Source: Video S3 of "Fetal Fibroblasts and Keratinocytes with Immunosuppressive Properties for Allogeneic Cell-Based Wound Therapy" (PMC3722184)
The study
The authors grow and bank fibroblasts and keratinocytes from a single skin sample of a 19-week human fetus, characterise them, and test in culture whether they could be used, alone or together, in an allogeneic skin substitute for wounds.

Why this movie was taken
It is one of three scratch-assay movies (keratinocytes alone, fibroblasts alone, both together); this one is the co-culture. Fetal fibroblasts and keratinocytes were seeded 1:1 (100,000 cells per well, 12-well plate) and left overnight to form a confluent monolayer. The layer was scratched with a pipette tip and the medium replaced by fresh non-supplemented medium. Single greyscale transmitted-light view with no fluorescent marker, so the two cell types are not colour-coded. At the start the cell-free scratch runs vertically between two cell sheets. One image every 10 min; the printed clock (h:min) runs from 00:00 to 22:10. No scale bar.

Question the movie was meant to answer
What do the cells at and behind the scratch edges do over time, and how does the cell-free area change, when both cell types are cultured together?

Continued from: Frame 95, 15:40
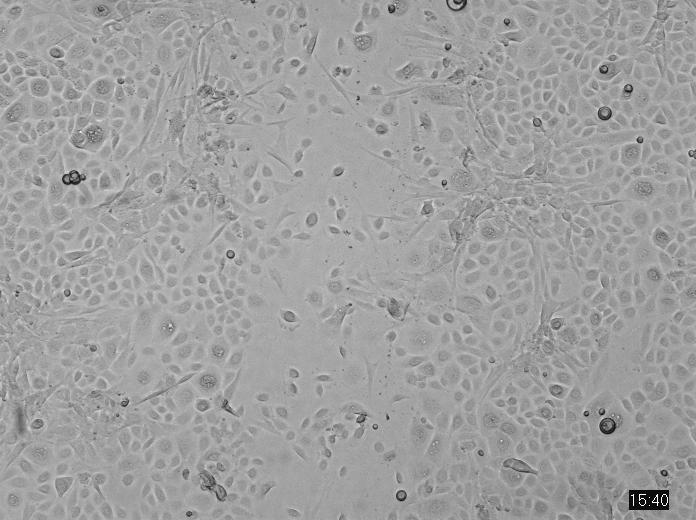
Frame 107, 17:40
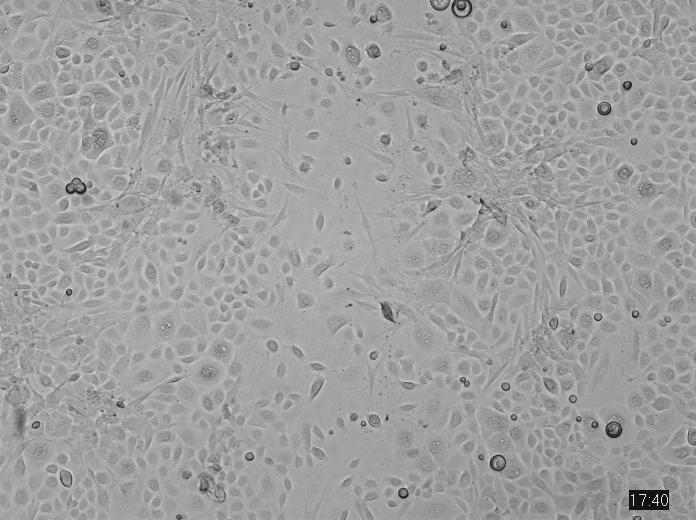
The wound is still filling cell by cell, and division on both sides helps supply it. In the right sheet one small cell is a pair at 16:20 and another, round from 16:20, is a pair at 16:40; at the left border, just behind the front, a round cell splits at 16:00 and its daughters flatten side by side. All follow the order sphere, pair, flat neighbours expected for mitosis. Those deep in the sheets add crowding more than immediate cover.

Rounding alone remains ambiguous: a large tailed cell in the lower right sheet becomes a sphere by about 16:50 and is still one, undivided, at 17:40, so mitotic delay, detachment or death are all possible.

Two cells at the right border contract without dividing. The tailed cell below the hub, partly open before, folds into a dark body again by 17:10 and stays compact. At the hub itself a cell darkens and curls around 17:10–17:20, but extends again by 17:40, fitting transient contraction; it may be the hub's earlier folding cell, which would make its folds irregular rather than rhythmic.

In the gap, slender probable fibroblasts lengthen along the wound, while small crawlers stay scattered and neither margin closes as a sheet.

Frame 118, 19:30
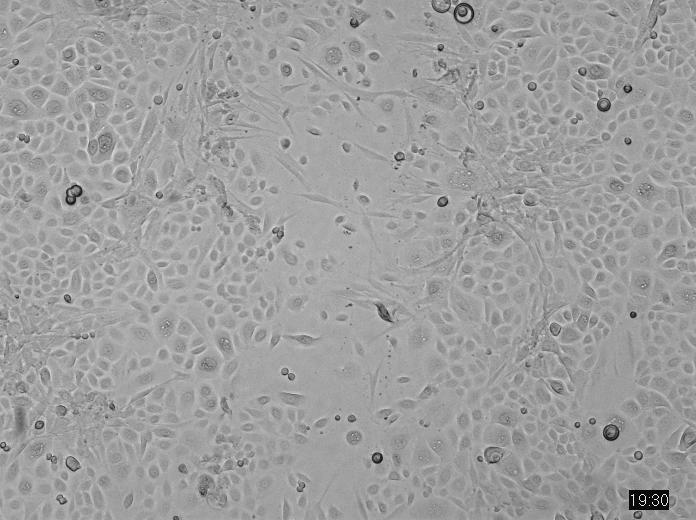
Division is accelerating, inside the wound as well as at its left border. In mid-gap at middle height, an oval, probable keratinocyte rounds by 17:50, is two small round cells at 18:20 and spreads apart by 18:40, as expected for mitotic rounding, cytokinesis and renewed adhesion. At the left border beside it, two neighbours round from 18:40 and 18:50 and are pairs at 19:00 and 19:10, so the dark cluster they form is four daughters. A cell in the lower gap is a sphere from 19:00 and a pair at 19:30, and others divide low in the gap and in the upper right sheet within the same half hour.

Probable fibroblasts keep lengthening: slender cells from the upper left now approach the long process held by the right hub's upper cell, possibly starting a bridge. The hub's curled cell thickens again around 18:30–19:00, then relaxes, while the tailed cell below it stays folded throughout, leaving detachment or death as options for that cell. The large sphere in the lower right sheet turns angular from about 18:50, then crescent-shaped around a round body, undivided and not respread, so failed mitosis or degeneration are possible. The lower gap remains open, without sheet closure.

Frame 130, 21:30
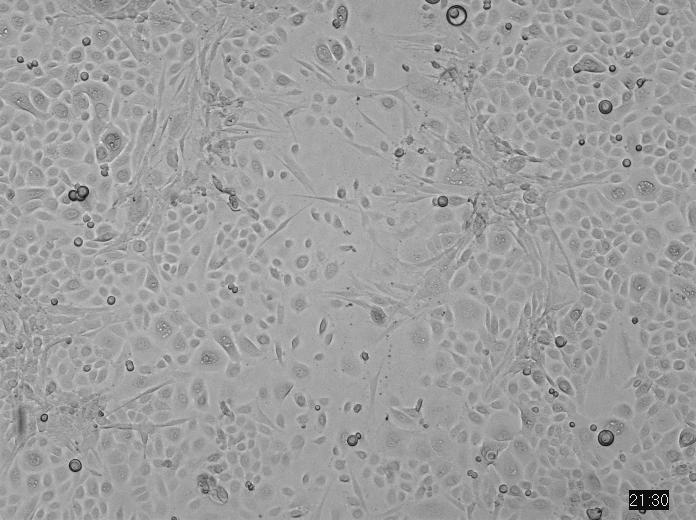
Cell division is now a strong second source of cover, roughly seven per hour in this field against about two per hour before 18:00. Several small, probable keratinocytes divide at and just behind the left border. One is a sphere at 20:10 and a doublet at 20:30; another is round at 20:50, paired at 21:10 and no longer stands out as a round pair by 21:30; a third becomes a doublet at 21:30. Others divide far back in both sheets, so freed space at the edge cannot be the only drive; growth factors from the cells themselves or simple time in fresh medium could also explain it. The dark cluster at the left border disperses by 20:30 among small flat cells, as daughters would.

Probable fibroblasts divide too: in the upper gap a slender spindle shortens, is round at 20:40 and a pair at 20:50, and both daughters are thin spindles again by about 21:20.

The tailed cell below the right hub stays dark until 21:10, then opens into a paler oval, so four hours of folding was not death. The hub becomes more star-shaped, with straighter strands radiating from it, as contraction would produce. Off the left border, a slender probable fibroblast extends diagonally into the gap. Small cells occupy more of middle height, but open patches remain between them, without sheet closure.

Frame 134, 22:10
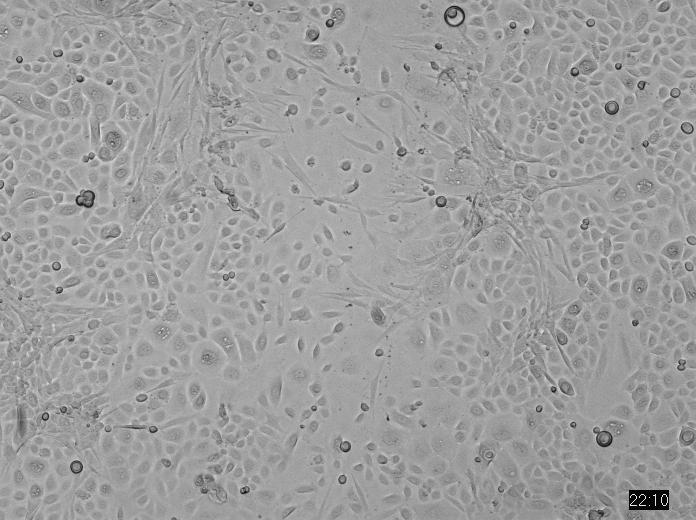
By its last frame, the co-culture has filled much of the wound without sealing it, and division is still adding cells to the left sheet and border. Of the small, probable keratinocytes there, two become doublets between 21:30 and 21:50 and no longer stand out by 22:10, so cytokinesis and respreading take roughly half an hour. Right beside the earlier doublet, another cell rounds by 21:40 and is a pair at 22:10. A doublet also appears deep in the right sheet, so proliferation is not confined to the edge.

The slender probable fibroblast off the left border stops extending and reverses: its trailing process shortens and its body thickens, fitting rear release and contraction. Near the lower left hub, a star-shaped cell also retracts to a short spindle, while the right hub persists.

Open patches remain at every height, the largest only a few cell widths across; cells cover roughly three fifths of the original space. Over 22 hours, individual migration supplied most of the early cover; division ran at a low rate from the start and became an important source only in the last four hours. The main margins never closed as sheets.

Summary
This mixed layer of fetal skin cells repopulates a wound mainly by loosely linked single-cell migration, with low-level division throughout and a late rise. Small, compact cells, probably keratinocytes, polarise at the freed edge, crawl, pause, round and respread, which fits weak or fluctuating adhesion. Spindle-shaped cells, probably fibroblasts, form contractile strands and hubs within the sheets.

At 00:00 the margins are compact and the gap is nearly bare. Breakaways appear by 01:00; a right-derived cell passes the midline at about 02:10, and a left-derived one seems to reach the opposite border at 03:40. Cells cover roughly two fifths of the original space by 06:10, half by 15:40 and three fifths by 22:10, with little net gain from 06:10 to 08:50 while crawlers leave the lower centre. Divisions occur in the sheets from 00:30, at the edge at 01:20 and in open gap at 03:50, 11:20 and 14:20; at least two per hour are visible until about 18:00 and about seven per hour afterwards. From about 15:40, probable fibroblasts also reach into the wound, lengthening along or across it. At 22:10 the original borders are blurred, but open patches remain.

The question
Edge cells mostly leave individually, change direction and sometimes return, while cells behind them rearrange, contract into hubs and divide. The cell-free area hardly shrinks at 00:30, shrinks fastest up to 06:10, then slowly and unevenly; middle height thins again at 15:40 before refilling. Closure is incomplete, without a joined advancing sheet.

The movie answers this well for behaviour. The monoculture movies help: keratinocytes alone also scatter as single cells and reach nearly the same cover (a bit over half), but more slowly (about a quarter at 06:10), whereas fibroblasts alone, in a gap twice as wide, creep from the edges and cover under a fifth. Co-culture thus gives faster early filling here, but with one field each, and cover judged from texture that misses very flat cells, this is only suggestive. Cell identity is inferred from shape.

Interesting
1. Small, probable keratinocytes scatter rather than advance as a sheet, and a pair meets, rounds and parts (01:30–02:00). Keratinocytes alone scatter too, so fibroblasts are not needed for it; immature junctions, low calcium or contact inhibition could be. I am confident of the scattering, not its cause. Test: vary calcium, stain E-cadherin and keratin 14, and track encounters.

2. Fibroblast-like hubs contract and later reroute tension (06:10–15:40), while the right hub's upper cell slowly lengthens a process into the gap from about 04:10. Two separate cells at that border fold and reopen repeatedly, one after four hours folded. They may pull on or guide neighbours. I am fairly sure of the contraction and unsure of any guidance. Test: label fibroblasts with vimentin or a reporter, cut strands by laser, inhibit myosin II, and use traction microscopy.

3. Division rises about threefold after 18:00, in both sheets as well as in the gap, and a spindle-shaped, probable fibroblast divides too (20:50). Keratinocytes alone also divide throughout, but I saw no such late rise there. KGF, made by stromal cells and known to drive epithelial proliferation and migration (PMC3407559), could contribute; freed space alone would not explain divisions far from the edge. I am confident of the rise in this field, not of its cause. Test: EdU with mitomycin C, KGF-receptor blockade, replicate fields, and unscratched co-cultures.

